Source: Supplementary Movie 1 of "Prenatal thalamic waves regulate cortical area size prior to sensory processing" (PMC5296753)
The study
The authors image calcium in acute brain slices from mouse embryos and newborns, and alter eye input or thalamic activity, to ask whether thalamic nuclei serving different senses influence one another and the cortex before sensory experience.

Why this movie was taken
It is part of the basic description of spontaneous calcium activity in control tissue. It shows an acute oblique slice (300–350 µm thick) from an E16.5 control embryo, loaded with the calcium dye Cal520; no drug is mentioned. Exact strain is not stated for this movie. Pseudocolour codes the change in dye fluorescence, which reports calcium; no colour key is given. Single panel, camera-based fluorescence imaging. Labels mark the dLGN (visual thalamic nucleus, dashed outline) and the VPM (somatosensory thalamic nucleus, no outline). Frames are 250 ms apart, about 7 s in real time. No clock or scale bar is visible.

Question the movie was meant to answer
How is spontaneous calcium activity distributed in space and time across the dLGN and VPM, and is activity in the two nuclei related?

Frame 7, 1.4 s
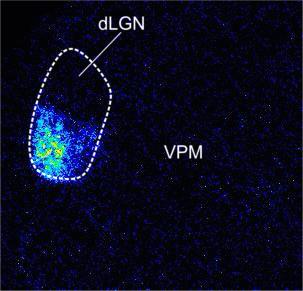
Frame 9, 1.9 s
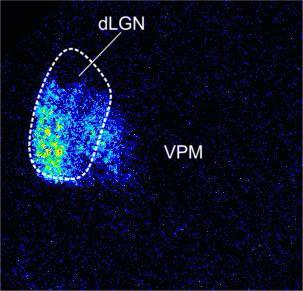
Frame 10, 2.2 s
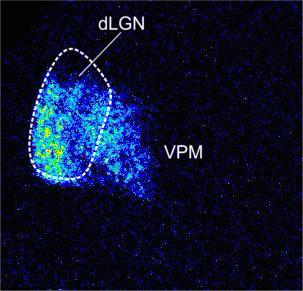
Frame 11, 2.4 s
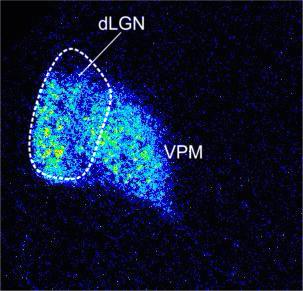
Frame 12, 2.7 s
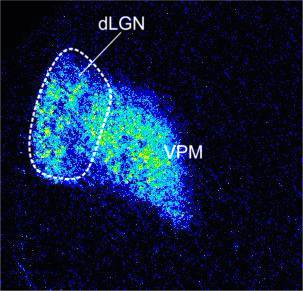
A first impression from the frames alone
Inner dLGN flank fires with the VPM, so a functional border appears to lie inside the drawn outline. Seen: from 2.4 to 3.6 s the flank inside the outline brightens, peaks and fades continuously with the adjoining VPM-side tissue. A dimmer strip separates it from the outer dLGN, which has a different time course, and no change in signal occurs at the dashed line. Inference: the flank may be VPM or border tissue inside a misplaced outline, a separate dLGN subdivision (core versus shell), or a zone of dLGN cells coupled mainly to VPM neurons. The last option would be a cellular bridge between the modalities. The earlier summary notes that the flank also follows the VPM in the companion VPM-led wave.

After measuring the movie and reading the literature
Travelling wave explains shared timing at nucleus edge
In one slice of embryonic mouse brain, tissue just inside the drawn edge of the visual nucleus keeps time with the neighbouring touch nucleus because a travelling calcium wave reaches both at about the same moment, and two opposite waves do not show that the true border lies inside the line.

What cannot be tested comes first. There is no marker stain for this slice and only two waves, so where the true border between visual (dLGN) and somatosensory (VPM) thalamus lies cannot be settled from these movies.

In Movie 1 a wave starts in the outer, lower dLGN and sweeps into the VPM. The first reader saw the inner flank of the dLGN share its timing with the VPM, separated from the outer dLGN by a dim strip, and proposed a functional border inside the drawn outline. The strip is real, in 2 of 2 waves in this slice. In Movie 1 the flank and the tissue just outside reach half-decay together (frame 18.1) while outer dLGN does so at 14.0, and onset does not jump at the dashed line. But the flank is not locked to the VPM: it rises at 8.3, the tissue just outside at 9.2, and deeper VPM at 11.6.

Movie 2 is the same slice with the wave running the other way (fine texture r=0.79 in register). The flank's onset is again intermediate, but its decay (19.7) now lies close to the outer dLGN (20.2) and far from the VPM (15.7). So decay follows the VPM in one of two waves. Clustering by time course puts the border outside the outline in one wave and inside in the other. A border that moves with wave direction mainly reflects travel time. The paper says as much in general terms: fronts move at about 142 µm/s and onset is delayed with distance, and Fig. 2d maps arrival times for both waves.

Some results lean toward the reader. In both waves the onset step is largest about 10 px inside the line, but the excess over neighbouring steps is under two standard deviations. The outline also shifted about 5 px vertically against the tissue between the two movies, so it is only approximate.

Two other slices, from manipulated embryos, show a clearer delay where waves cross from VPM to dLGN: 4 of 4 waves in one and 1 of 1 in the other. There the delay lies at or outside the drawn line, not inside it, and no inner band follows the VPM. Movie 4 is saturated at the crossing and cannot be used.

I conclude that shared timing at the flank is ordinary wave spread across an approximate outline. The dim strip and a possible conduction delay at the nuclear border are seen; their cause is untested, and bridge cells have no specific support.

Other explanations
- Outline drawn too large, so flank is VPM or border tissue: about 35% as a contributor (can coexist). For: weak slow zone about 10 px inside, 2 of 2 waves; 4.8 px outline shift. Against: dLGN-like decay in Movie 2. Needs markers in this slice; cannot be run.
- Core/shell or other dLGN subdivision: about 15%. For: strip repeats in 2 of 2 waves of this slice; brighter outer rim in Movies 5 and 6. Against: in Movies 5 and 6 there is no VPM-following inner band inside the outline, and Movie 5 VPM-only waves fall to 0.01-0.09 just inside the line (about 0.6 in VPM).
- Bridge cells coupled mainly to VPM: about 3%. No specific support and no single-cell resolution; needs paired recordings, not available.
- Scattered or out-of-focus light: about 20% contribution. For: lamp-lit widefield imaging of 300-350 µm slices. Against: the flank rises before adjacent VPM in Movie 1.
- Colour-scale distortion: about 10% for decay values; onset order survives three measures.

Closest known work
- PMC5296753 (opened, source; nearest known). Same: these waves, arrival maps in Fig. 2d, distance-dependent delay. Left over: the dim strip is not discussed, and the onset delay at the dLGN/VPM line is not measured, in the text read.
- PMC9988258, PMC5209361, PMC11463969: not opened, abstracts only. Embryonic retinal waves, brainstem waves, and thalamic cell identities; none describes this border.
Six searches of open-access titles and abstracts found no paper on a dLGN/VPM wave seam; that is a limited search.

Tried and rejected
- My first statement that the wave is two to three times slower inside the outline: withdrawn; bootstrap gives about twice, under 2 SD.
- Fixed rule 'flank follows VPM': onset intermediate in 2 of 2, decay with VPM in 1 of 2.
- Clustering as an anatomical border finder: moves with wave direction.
- Movie 2 as an independent slice: same slice.
- Movie 4 as a second control slice: display saturated over the thalamus at the border crossing.
- Repeated frames: none.
- First Movie 6 frame choice was wrong; re-viewed at correct frames.
- Cannot be run here: marker registration, many waves in control tissue, coupling measurements.

